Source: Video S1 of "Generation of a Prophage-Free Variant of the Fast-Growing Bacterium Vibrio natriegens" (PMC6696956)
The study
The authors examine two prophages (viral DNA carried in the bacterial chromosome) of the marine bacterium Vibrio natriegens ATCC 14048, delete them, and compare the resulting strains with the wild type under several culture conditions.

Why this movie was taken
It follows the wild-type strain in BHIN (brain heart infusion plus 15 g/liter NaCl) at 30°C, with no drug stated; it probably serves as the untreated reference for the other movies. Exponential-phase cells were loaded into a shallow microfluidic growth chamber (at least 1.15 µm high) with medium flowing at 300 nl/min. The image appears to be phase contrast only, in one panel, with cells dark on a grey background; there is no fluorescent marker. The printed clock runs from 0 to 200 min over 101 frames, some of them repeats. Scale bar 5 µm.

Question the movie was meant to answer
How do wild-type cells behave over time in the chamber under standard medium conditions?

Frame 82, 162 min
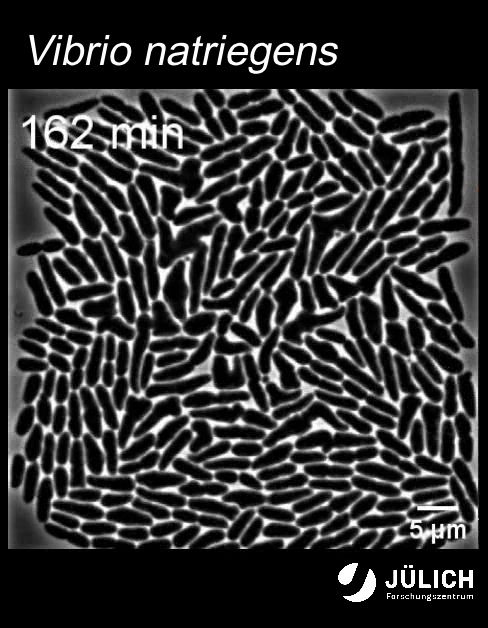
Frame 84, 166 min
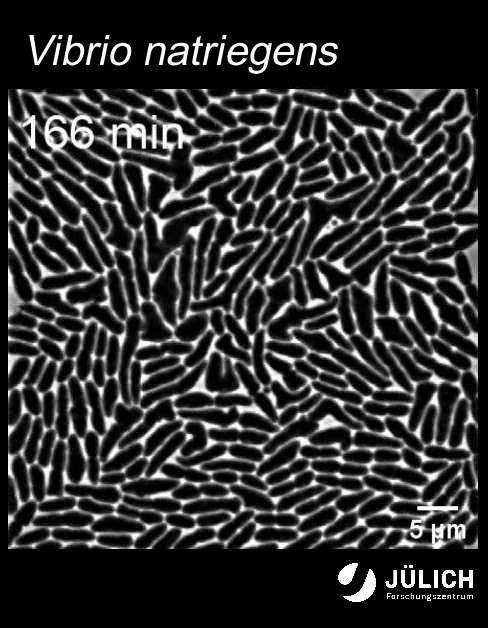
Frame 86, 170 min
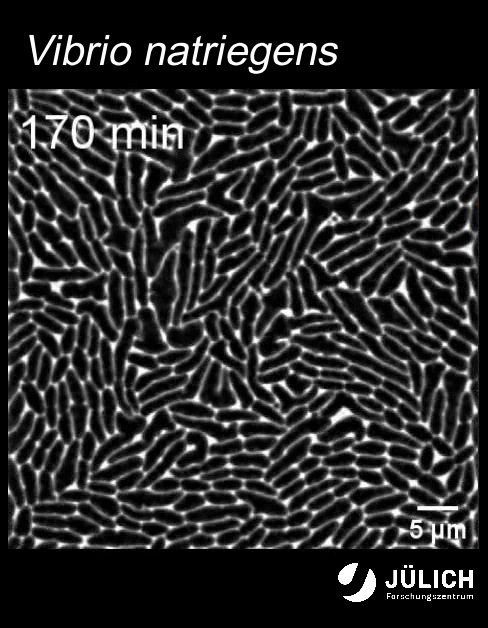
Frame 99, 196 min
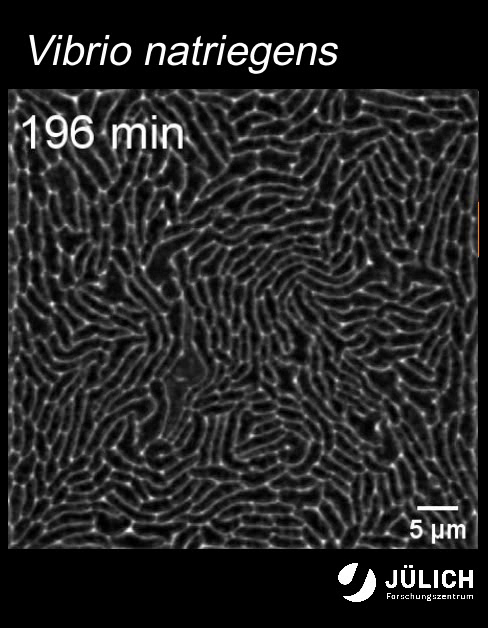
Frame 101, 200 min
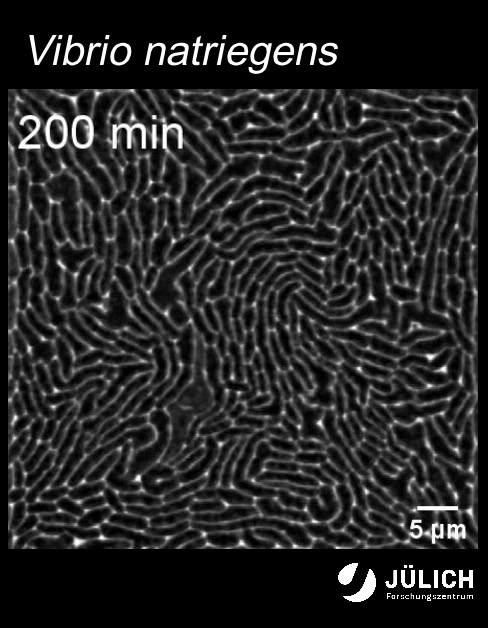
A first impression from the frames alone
One broad cell pales gradually while keeping its outline, with small bright features inside or at its lower edge. Seen: the cell is clearly paler than its neighbours by about 188 min, carries bright specks or short lines near its lower edge at 188-200 min, and keeps its outline while being moved. Other broad areas, such as the one at upper left, appear to stay darker, so width alone may not explain the pallor. Established: loss of phase darkness means lower dry mass per light path; phage lysis normally empties a cell within a frame or two, and phase contrast lightens the middle of wide objects. Inference: slow leakage, a wall-weakened swollen form, flattening under the roof, or early prophage-linked damage. This is the only candidate for envelope failure in the movie.

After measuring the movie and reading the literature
One squashed bacterium suddenly turns pale
In a crowded untreated colony, one wide misshapen bacterium kept spreading and became notched on one side, then within a few minutes turned paler than any equally wide neighbour while keeping its outline, which may be a leak but was not tested with any marker.

No available test can show a leak or death here: the movie is phase contrast only, has no marker, and ends 4-6 minutes after the main change. What follows concerns one cell in one untreated movie.

The pale cell is real. As the colony packs, several central cells become broad and irregular. One, misshapen by 150 min, spreads into a long body about 2.4 µm wide at its middle. Its outlined area grows from 13.0 to 20.8 µm2 between 162 and 186 min, although the outline may include more than one cell later on.

Much of its early paling is shared. Contrast falls across the image as gaps close, and another wide area lightens alongside it until about 186 min. Until 196 min a few narrower places elsewhere were just as pale, so the first reader's long, gradual and unique change is too strong. What is particular is a step at 194-196 min. From then none of nine equally wide places matches it, with a maximum of 21 against 32-37; in the last two frames no other place of half-width 5.5 px or more does. Width alone is therefore not enough.

The lower part of the body, of ordinary width, goes from about 14 at 192 min to 38 at 198 min while matched cells stay at 11-13. This supports loss of contents over flattening, but hand-placed readings vary by several levels, and at 200 min that part reads an uneven 20-31. The bright 'specks' begin as a left-edge notch by 166-178 min. They may be a one-sided septum or a trapped gap.

My reading, at even odds, is an envelope leak or lysis in a deformed cell, held in outline by its neighbours. One wild-type cell under mitomycin pales over about five minutes and keeps its outline in the same way, so those features do not mark a special slow leak. The main rival is a living cell thinned by the roof: very broad prophage-free cells look pale as well. Prophage involvement is untested. Spontaneous induction is below 1% by qPCR, so one event is plausible, but prophage-free cells also become pale under mitomycin.

The paper does not describe this event in the text, figures 3 and 4, or supplement passages examined. Flattened, ruffled, growing bacteria are known from compressed E. coli. What remains is a single untreated example, of modest interest. Filming untreated prophage-free cells to the same crowding, with propidium iodide and a cytoplasmic marker, would decide it.

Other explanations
1. Live cell thinned or flattened under the roof, plus phase-contrast shade-off: 30%. For: early paling shared with another wide area; in S2 prophage-free + MMC, regions of half-width >=12 px read 35-38 against 14-26 for ordinary widths. Against: 0 of 6-9 equally wide places here match it, and the ordinary-width lobe pales. Cell height is unmeasured.
2. Spontaneous prophage lysis as the specific cause: 10%. For: 0.13% VNP1 and 0.61% VNP2 excision by qPCR. Against: no reporter in this movie; at least 1 prophage-free cell in S2 also becomes pale and outlined, though under MMC. No untreated prophage-free movie reaches packing.
3. Several cells meeting or overlapping, with loss of focus: 8%. Overlap should darken, but the outline is ambiguous after frame 94.
4. Display scaling alone: 2%; it cannot make a local step. No frozen frames in 56-101.

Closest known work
Nearest opened: PMC4471898, compressed E. coli growing into flat, ruffled, bulged shapes. Same: flattening shape with continued growth. Differs: species, imposed compression; no pallor step in the passages read.
PMC4601790 (opened): summarises irregular flattened E. coli over 5 µm wide in shallow slits that still divide; no leakage.
PMC6696956 (source, opened): lysis under MMC and sub-1% spontaneous induction; same organism and chamber type, different condition.
PMC8372035 (title and abstract opening only): beta-lactam lysis of single cells; drug-driven.
Left as new: only one untreated V. natriegens cell of this shape paling abruptly with its outline kept; a single example, no new mechanism.

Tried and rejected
'Width alone': rejected, 0 of 6-9 equally wide places match. 'Palest object throughout 86-101': rejected, 1-7 narrower places match or exceed it at frames 94-99. 'Frozen frames': none in 56-101. 'Division at frame 95': the outline is merely cut; the path between parts stays darker than a usual boundary but rises from 19 to about 40, so neither open nor closed is shown. 'Late internal debris': the bright features trace to an edge notch. 'Phage-specific look': a prophage-free cell also goes pale under MMC. Earlier lobe points at frames 96 and 101 were on an edge and were re-measured; results are mixed.

